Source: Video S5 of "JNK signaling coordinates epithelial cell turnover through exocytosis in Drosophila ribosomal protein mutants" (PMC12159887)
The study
The authors use Drosophila larvae carrying one mutant copy of a ribosomal protein gene (Minute/+, here RpS3/+), which develop slowly but become nearly normal adults. They study cell death, cell proliferation, calcium activity and secretion in the wing pouch, the oval part of the wing imaginal disc that becomes the adult wing blade.

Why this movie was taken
It goes with a supplementary figure on calcium imaging and cell viability. A wing disc was dissected from a wandering third-instar RpS3/+ larva, incubated with SYTOX and filmed alive in culture medium on a confocal microscope. SYTOX fluoresces on binding DNA in cells whose plasma membrane is compromised, so it marks non-viable cells. The single panel shows one colour, magenta, taken to be SYTOX; no colour key is given. Frames were acquired every 10 s (53 frames in this file); no clock or scale bar is visible. The caption gives 1 mM SYTOX, the Methods 1 µM. A companion movie shows a calcium reporter in SYTOX-treated RpS3/+ discs; whether it is the same disc is not stated.

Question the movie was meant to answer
Where in the cultured disc is there SYTOX signal, and does it change over the recording?

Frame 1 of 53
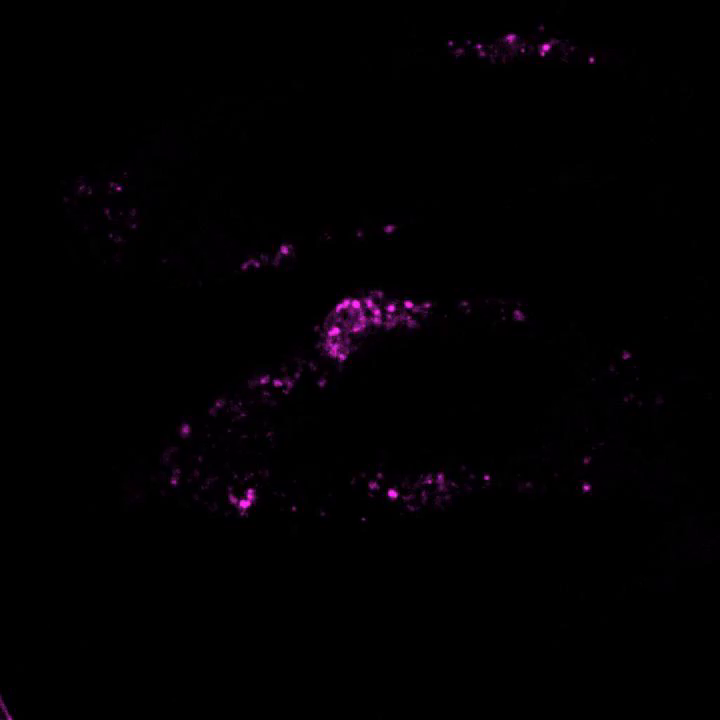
The wing disc is a folded epithelial sac: a tall, pseudostratified columnar layer forms the pouch, hinge and notum, and a thin squamous peripodial layer covers it. In ribosomal protein mutant discs, including RpS3/+, other work finds proteotoxic and oxidative stress, high Xrp1 and raised JNK activity (PMC8675655, PMC6936874); apoptosis is also thought to rise, with extra proliferation replacing lost cells. Dying cells usually leave the epithelium basally as shrunken fragments. Intact membranes exclude SYTOX, so early apoptotic cells should stay dark; the dye reports late apoptotic, necrotic or mechanically damaged cells. The experiment asks whether the explanted tissue stays viable during imaging.

At the start, the disc already contains membrane-compromised cells, but they are confined to patches. SYTOX marks scattered puncta and one dense cluster, arranged in bands around a large, nearly unlabelled oval. The companion calcium recording shows the same bodies in the same places, so it is the same disc, and there the oval is solid tissue: the interior of a lobe whose free edges face signal-free clefts. The cluster and most bands lie along those edges, so many compromised cells sit at or near the tissue surface. The lobe could belong to the pouch, but neither movie establishes this. Most of its cells in this optical section appear to exclude dye, provided the dye penetrated there. Many puncta look small and clumped, consistent with condensed or fragmented nuclei. One frame cannot separate deaths in the larva from dissection damage, or from dye held in debris.

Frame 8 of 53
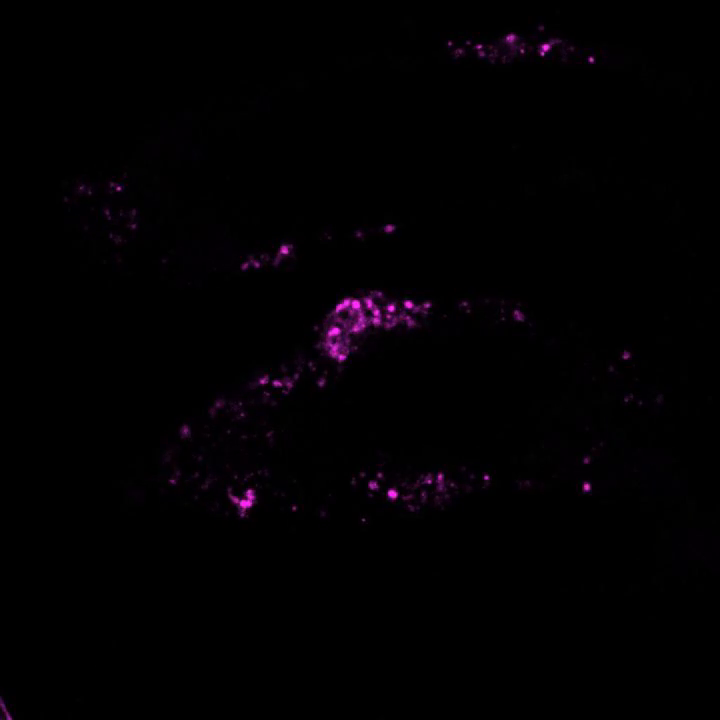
The disc shows no clear new loss of membrane integrity over these 70 seconds. The same SYTOX-marked bodies persist in the dense cluster and surrounding bands, and the dark oval, the interior of the tissue lobe, stays unlabelled. Small differences among the faintest puncta are no larger than the flicker between neighbouring frames.

A cell whose membrane ruptured widely in this plane would probably begin to take up dye within seconds, although in other cells nuclear SYTOX signal can keep rising for many minutes after a membrane is perforated (PMC5574961). The stable pattern therefore argues against a rapid wave of necrosis at the start of imaging. It says little about apoptosis, which usually takes tens of minutes or longer and admits SYTOX only late.

The labelled bodies also keep their positions relative to one another, so they are probably lodged in or stuck to the tissue rather than drifting in the medium. Their steady brightness suggests that dye binding was already near equilibrium, and thus that these cells were compromised before filming began, though whether in the larva or at dissection remains open.

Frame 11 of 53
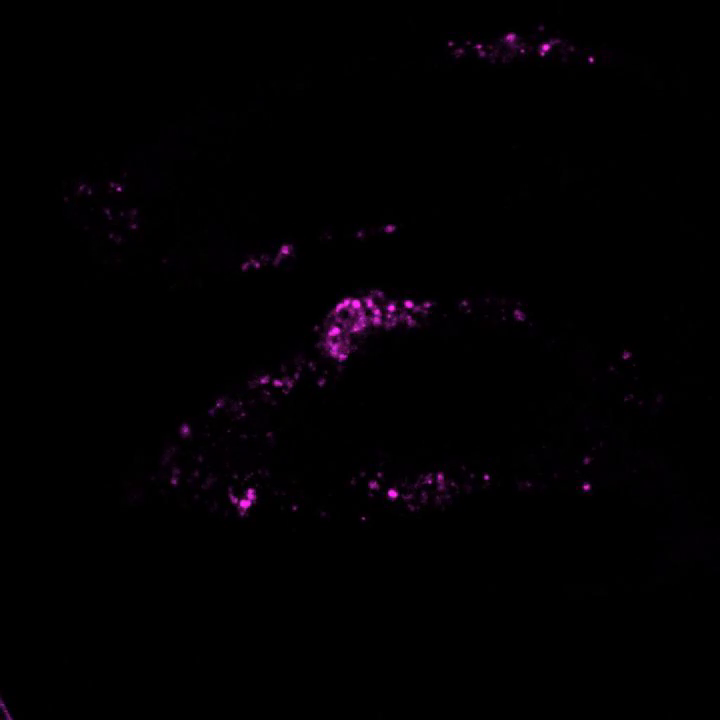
The disc's population of membrane-compromised cells stays the same over these 30 seconds, now 100 seconds into the recording. The same SYTOX-marked bodies persist in the cluster and bands, none clearly appears in the dark oval, and the slight differences among dim puncta come and go like flicker. This extends the evidence against rapid necrosis, but is still too short to test slower death.

The dense cluster holds more than separate condensed nuclei: bright bodies sit in a weaker haze that surrounds a few rounded dark spaces, and this arrangement also holds steady. The bright bodies are probably compacted chromatin, and the haze could be DNA spilled from broken cells, weak dye binding to RNA, or out-of-focus nuclei. The dark spaces may be surviving cells that exclude dye, or vacuoles or gaps in debris; without a label for live cells, the movie cannot distinguish these.

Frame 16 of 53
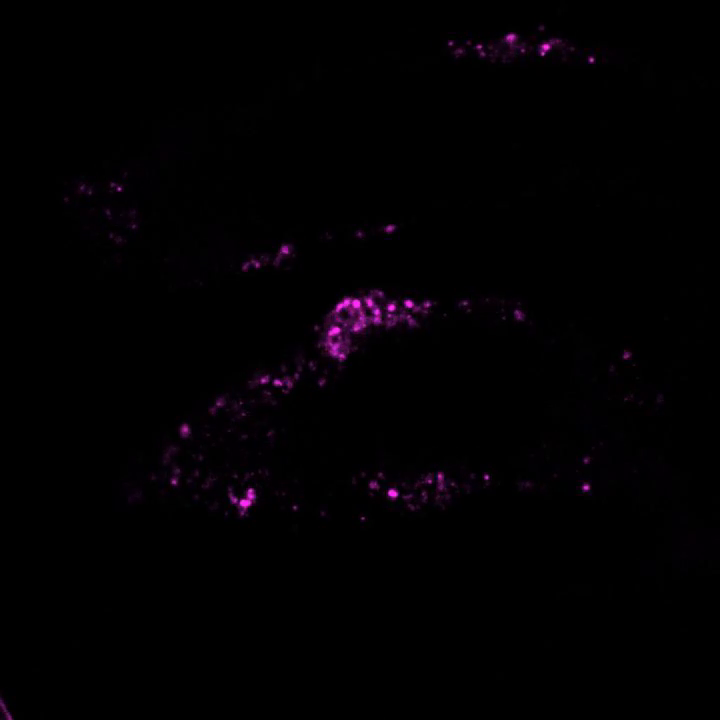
The disc again shows no visible new loss of membrane integrity, now 150 seconds into filming. The same SYTOX-marked bodies persist in the cluster and bands, and the dark oval, the interior of the tissue lobe, gains none. Some of the faintest puncta look slightly dimmer while others at the lobe's tip brighten, as expected from a small tilt or focus shift, so this does not show that corpses are being cleared. In other work on discs, neighbouring epithelial cells or haemocytes engulf apoptotic fragments, usually over much longer than this interval, so the absence of visible clearance here is expected.

The haze within the dense cluster has neither spread nor clearly thinned, and its dark spaces keep their places. Freely dissolved nucleic acid would probably disperse over this time, so the haze more likely comes from material held in cell remnants, bound in a clump, or lying out of focus. The fixed spacing of the labelled bodies also gives no sign that the surrounding tissue is contracting or shedding them.

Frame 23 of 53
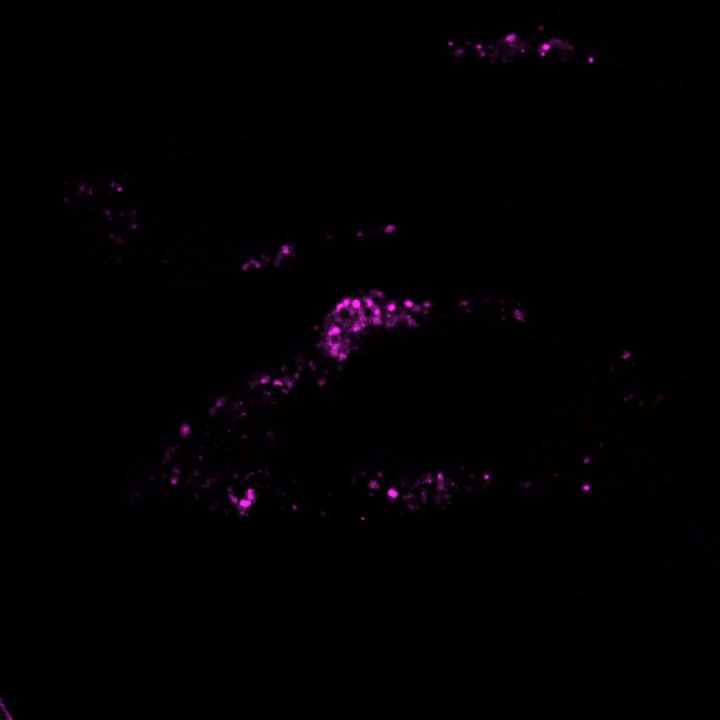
The disc still shows no new membrane rupture at 220 seconds. The same SYTOX-marked bodies persist in the cluster and bands, the interior of the tissue lobe gains none, and changes among the faintest puncta remain within flicker. Repeated laser exposure can injure cultured tissue, but here it has not visibly added permeable cells in this plane, although photodamage that kills by apoptosis would take longer to show.

This steadiness matters for the calcium experiments. The companion calcium recording is of this same disc, and at 190 to 200 seconds it shows a brief, local calcium transient in the other arm of the tissue, where SYTOX marks nothing. That cell or small group of cells therefore signalled without detectable membrane rupture in this plane. The short, confined rise resembles the local calcium bursts, about 44 seconds long, reported in InsP3 receptor-depleted discs rather than the tissue-wide waves that last minutes (PMC4980486). Corpses elsewhere, or cells with sublethal damage, could still release signals such as ATP that stimulate living neighbours.

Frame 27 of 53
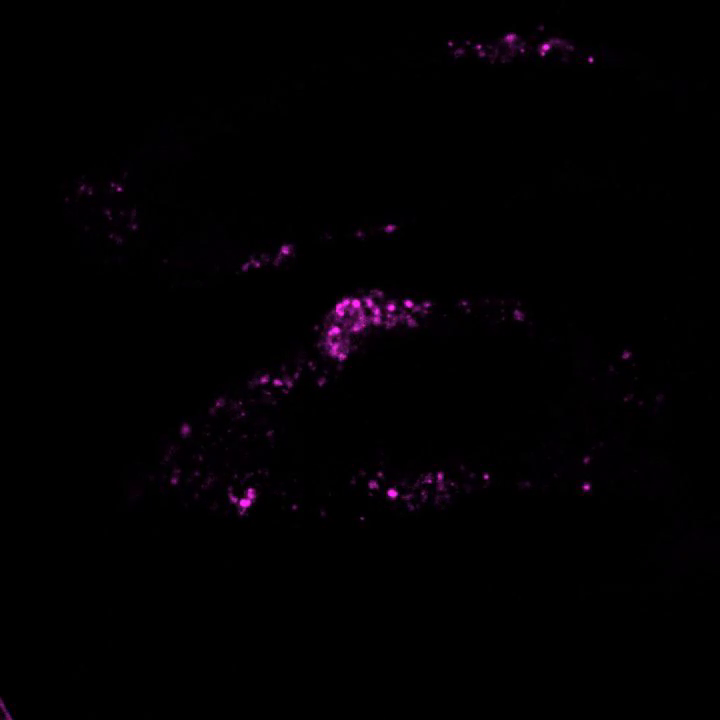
The disc gains its first clear new SYTOX-marked body, on the edge of the upper dark space in the dense cluster, at 260 seconds. In one 10-second step the signal there rises about fourfold, and the dark space beside it rises about threefold after holding steady since the start. This is far beyond flicker, and the rest of the cluster hardly changes.

The cell or remnant there may have lost its membrane barrier, so that dye reached compact chromatin. The surrounding signal does not fall by a matching amount, so a neighbouring body sliding sideways in this plane is unlikely. A labelled fragment rising into the plane remains possible, because slight focus drift is also under way, although that drift changes other bodies gradually. Nuclear dye signal can take minutes to build up in perforated cells (PMC5574961), so such an abrupt rise would fit best with a widely ruptured cell or a nucleus already condensed.

Elsewhere the bodies in the bands persist and the interior of the tissue lobe stays dark. They show no general dimming under repeated illumination, so bleaching is unlikely to be hiding a steady rise in permeable cells. Most of the labelled population still looks like a standing stock of earlier deaths or dissection damage.

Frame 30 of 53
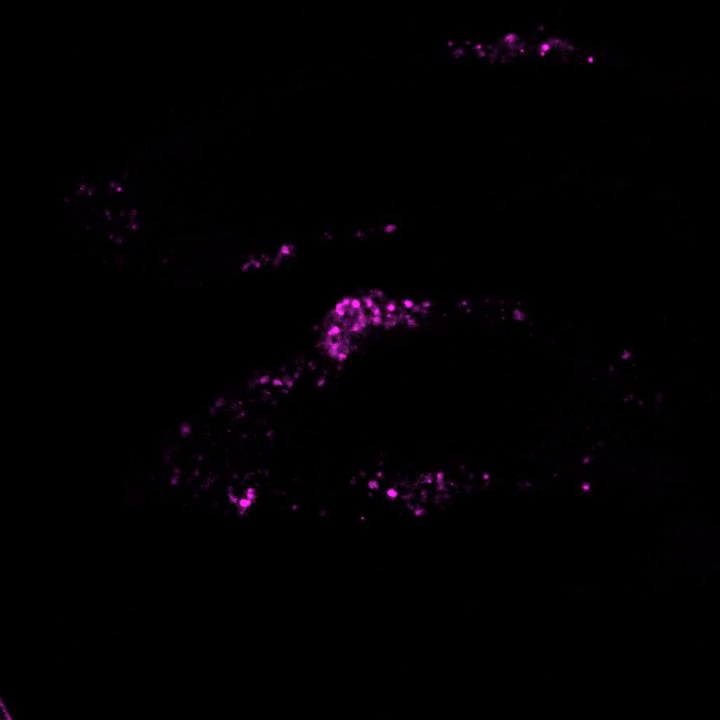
A second new SYTOX-marked body appears at 270 seconds, in the band along the lower edge of the tissue lobe. On that band's outer side, where there was almost no signal at 260 seconds, a distinct body is present one frame later and persists to 290 seconds at a steady level.

A cell at this free edge may have lost membrane integrity and let dye reach its DNA. Dye usually takes longer than one 10-second step to fill a nucleus; in perforated cells elsewhere, nuclear SYTOX signal rose for minutes (PMC5574961). A fragment that was already labelled could therefore have moved into the plane instead. The faint puncta beside it rearrange slightly, but their losses amount to only about a sixth of the gain, so a body sliding over from next door does not account for it. Either way the change is local: the other labelled bodies hold their places and the interior of the lobe stays dark.

The body that appeared in the dense cluster at 260 seconds also persists, at full strength, and the upper dark space beside it stays about three times brighter than before. That was a lasting change, but it fits partial covering of the space by the new body at least as well as dye filling a surviving cell.

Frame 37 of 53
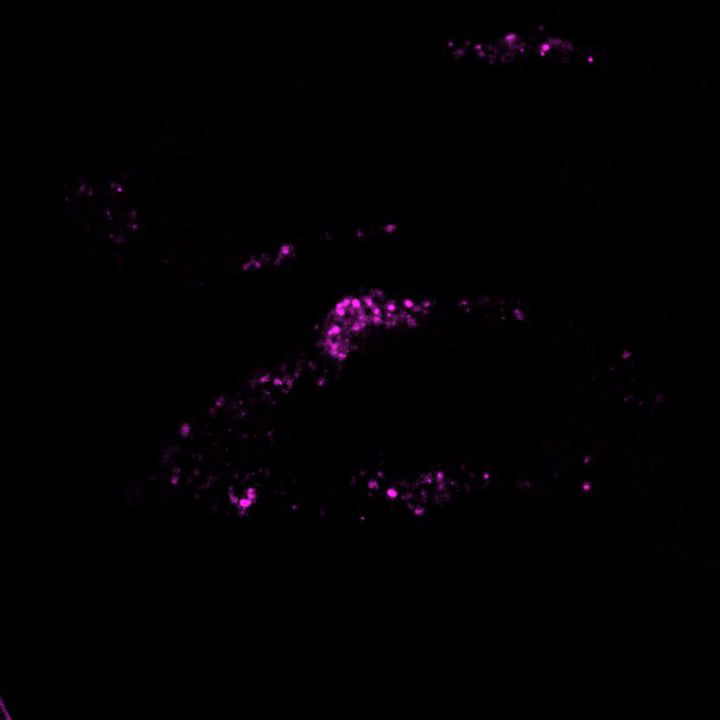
The disc shows no further loss of membrane integrity between 290 and 360 seconds. The two bodies that appeared in the dense cluster and in the band below the lobe persist at steady brightness, and the lobe's interior still gains none. In the cluster, the lower rounded dark space keeps its ring and its depth, so nothing suggests that dye has entered a surviving cell there.

Around 350 to 360 seconds, several older bodies dim while others at the lobe's tip brighten, as expected from a small shift in focus or tilt. Both new bodies come through this shift unchanged, which makes it unlikely that they were old bodies brought briefly into view by focus alone. Their flat signal after an abrupt rise still fits either quick saturation of exposed, compact chromatin or fragments that moved in and lodged.

In the companion calcium recording of this disc, brief local transients at about 320 to 330 seconds and from about 350 seconds occur in tissue without SYTOX signal, away from both new bodies. This again shows signalling where no rupture is detected in this plane.

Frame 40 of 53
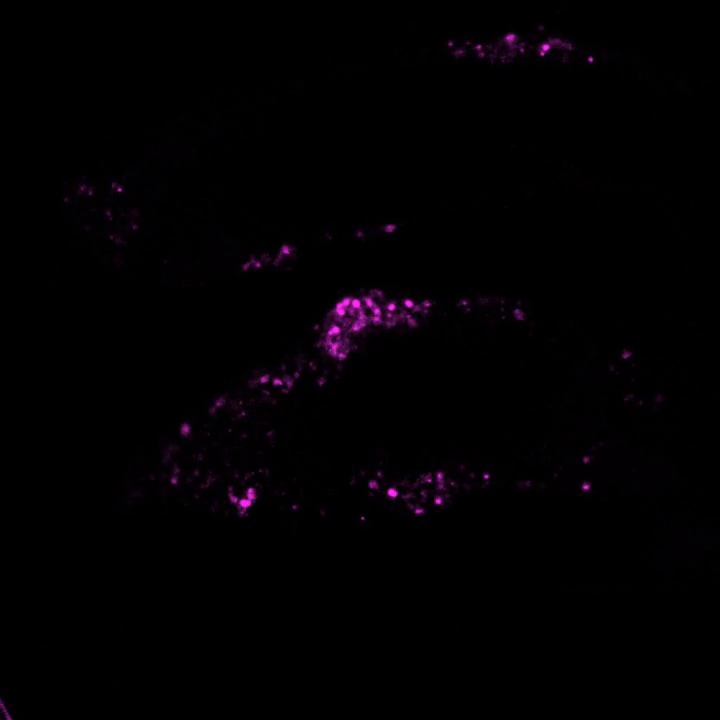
The disc gains a third newly labelled body, in the same band below the tissue lobe as the second and close beside it, on the lobe-facing side. Only faint signal lies there at 370 seconds, but a compact SYTOX-marked body is present at 380 seconds, about six times brighter than the spot was before, and it persists at 390.

A cell may have lost membrane integrity there, with dye quickly binding condensed chromatin. The body appears at full brightness within one 10-second step, which is fast for gradual dye entry, so a labelled fragment moving into the plane remains possible. However, the signal around it does not drop beyond its usual fluctuation, and the focus of other bodies is stable over these frames, so neither a sideways shift nor a general focus change explains it well. Two additions in one patch suggest either loose remnants or locally damaged edge tissue still losing cells.

The companion calcium recording shows no calcium rise in the tissue around this body as it appears, so a new rupture, if it was one, did not visibly excite its neighbours. The body added earlier to the dense cluster persists, and the lobe's interior still gains no labelled cells.

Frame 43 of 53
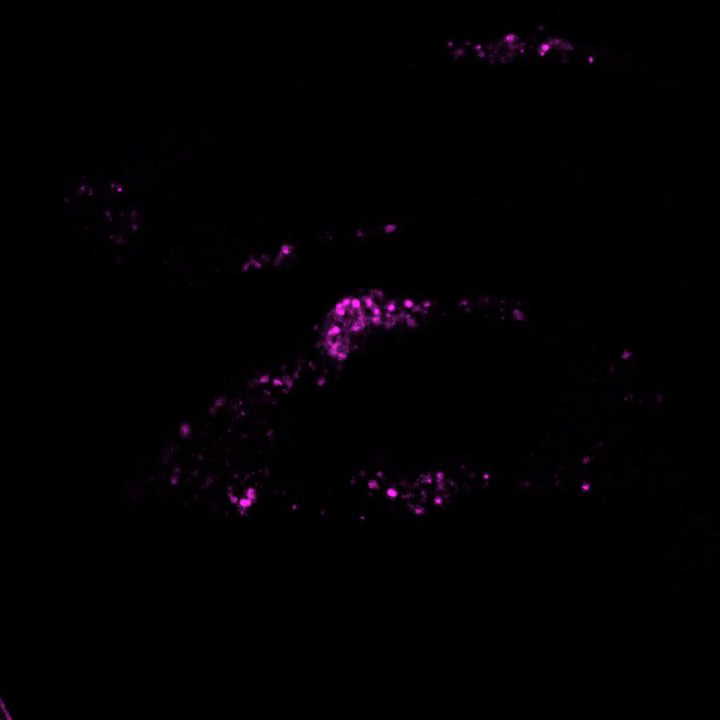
The disc shows no new loss of membrane integrity between 390 and 420 seconds. The SYTOX-marked bodies stay in the cluster and bands, the interior of the tissue lobe gains none, and differences among the faintest puncta remain within flicker.

The body added to the dense cluster and the two added to the band below the lobe all persist in place without brightening, and no further one joins them. Their persistence shows that they were not brief flashes of floating debris. It fits labelled fragments that moved into view and then lodged, but also cells whose dye binding saturated quickly, so it does not settle whether any was a death. If the band were losing cells rapidly, more bodies would probably be appearing, though 30 seconds is too short to exclude slow, sporadic loss.

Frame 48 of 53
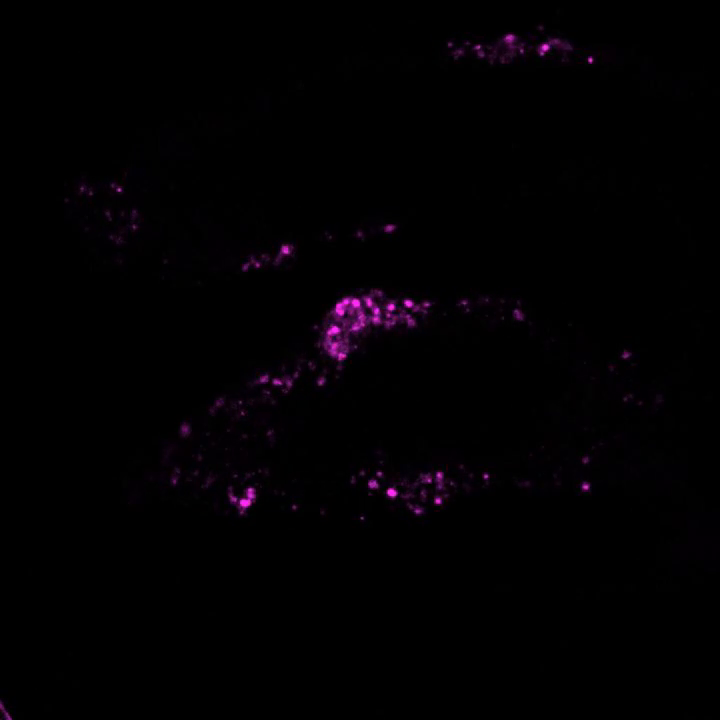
The disc's stock of membrane-compromised cells stays essentially unchanged from 420 to 470 seconds. The same SYTOX-marked bodies hold their places in the cluster and bands, the interior of the tissue lobe gains none, and the body added earlier to the dense cluster keeps its brightness.

The one small change is in the band below the lobe, where the added body on the outer edge becomes about a tenth weaker than at 420 seconds and stays so, while its centre shifts very slightly. A freshly permeable nucleus would more likely brighten or hold its level, so this fits a fragment shifting or leaving focus in a loose patch, though DNA loss from a broken cell or local bleaching could also contribute. It does not show clearance.

Nearly eight minutes without a spreading or accelerating rise in SYTOX suggests that culture and imaging are not causing widespread rupture in this plane. Cells already committed to apoptosis but still intact would remain invisible to the dye.

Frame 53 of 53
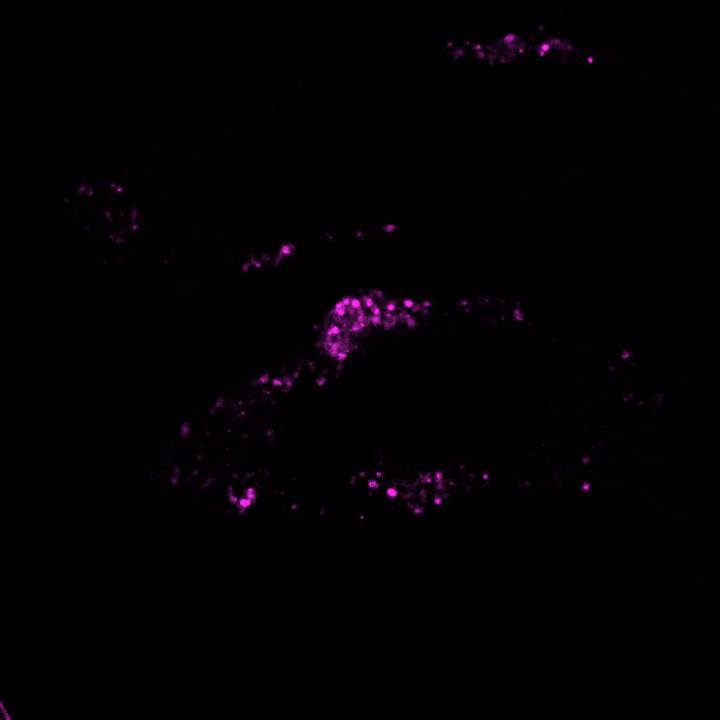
The disc shows no new loss of membrane integrity between 470 and 520 seconds, so the recording ends with nearly the same stock of SYTOX-marked bodies it began with. They remain in the dense cluster and surrounding bands, together with the three added during filming, one in the cluster and two below the tissue lobe. The lower dark space in the cluster is still open, so no dye-filled cell has formed there; the upper one remains partly closed beside the added body.

Over almost nine minutes, the signal stays patchy and mostly along the edges of the tissue, outside the lobe's interior, with three abrupt local additions and no spreading rise. Most of the marked cells were therefore probably compromised before filming, by death in the larva or by dissection. Their position at free edges makes handling damage or stuck debris plausible for many. The tissue in this plane seems to tolerate short imaging without widespread rupture. Without a wild-type disc or other focal planes, the movie cannot attribute these corpses to RpS3 loss, or exclude early apoptosis or poor dye penetration inside the lobe.

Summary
The wing disc is a folded epithelium that must replace the cells it loses. In other work, ribosomal protein mutant discs, including RpS3/+, show raised stress signalling through Xrp1 and JNK (PMC8675655, PMC6936874), and are thought to lose more cells by apoptosis. SYTOX is kept out by intact membranes, so it reports late apoptotic, necrotic or damaged cells, not early apoptosis.

At 0 s the disc already held such cells, in one dense cluster and in bands along the edges of a tissue lobe whose interior stays dark. This stock stayed nearly unchanged to 520 s, without a spreading rise, visible clearance or strong bleaching; the original bodies kept a median of about 95% of their brightness. Three bodies appeared abruptly and lasted: one in the dense cluster at 260 s, and two in the band below the lobe at 270 and 380 s. Each reached its level within one 10 s step and then did not brighten. No neighbouring body lost a matching amount of signal, so sideways shifts explain them poorly, but new ruptures and fragments entering the plane both remain possible. Most marked cells were probably compromised before filming, in the larva or at dissection.

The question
The movie answers most of the question. SYTOX signal lies in the dense cluster, in bands along the edges of the dark lobe and in separate patches farther away, while the lobe's interior gains no clear labelled cells (frames 1, 16, 30, 40 and 53). Over 520 s the pattern is essentially stable, apart from the three additions (frames 27, 28 and 39) and small changes that follow focus or tilt.

The companion calcium recording shows the same bodies and the same three additions at the same frames, so it is the same disc filmed at the same time. It shows that the dark oval is tissue, and that most SYTOX bodies lie at or near tissue edges facing signal-free clefts. Whether the lobe is pouch is not established. Brief local calcium transients there occur in tissue without SYTOX signal, for example at 190 to 200 s and 240 to 260 s, so those signals did not come from cells seen to rupture in this plane. Poor dye penetration could still keep the interior dark, and the movie cannot show whether RpS3 loss caused these deaths.

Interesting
1. Compromised cells concentrate in one cluster on the lobe's edge. This could be a site where corpses collect, such as a fold or the basal side, or a dissection injury. Clustering is clear; its cause is unknown. Z-stacks with a membrane label, cleaved Dcp-1 staining and wild-type discs dissected identically would separate these.

2. Two of the three additions came 10 s apart in different patches, and two came in the same patch 110 s apart. This could mean damaged edge tissue still losing cells, or loose remnants moving. I am confident that they appeared, but not that they were deaths. The calcium recording shows no clear rise in the tissue around any of them as it appeared; signal at the bodies themselves could be dye leaking between channels. Fast z-stacks with a nuclear marker would show whether an intact nucleus preceded each.

3. Rounded dark spaces sit within the cluster's haze. The lower one stayed open throughout, while the upper one became about three times brighter at 260 s, when a body appeared on its edge. They could be surviving cells, engulfing haemocytes, vacuoles or gaps. Confidence in any identity is low. Haemocyte and membrane markers, with DNase treatment to test whether the haze is exposed DNA, would help.

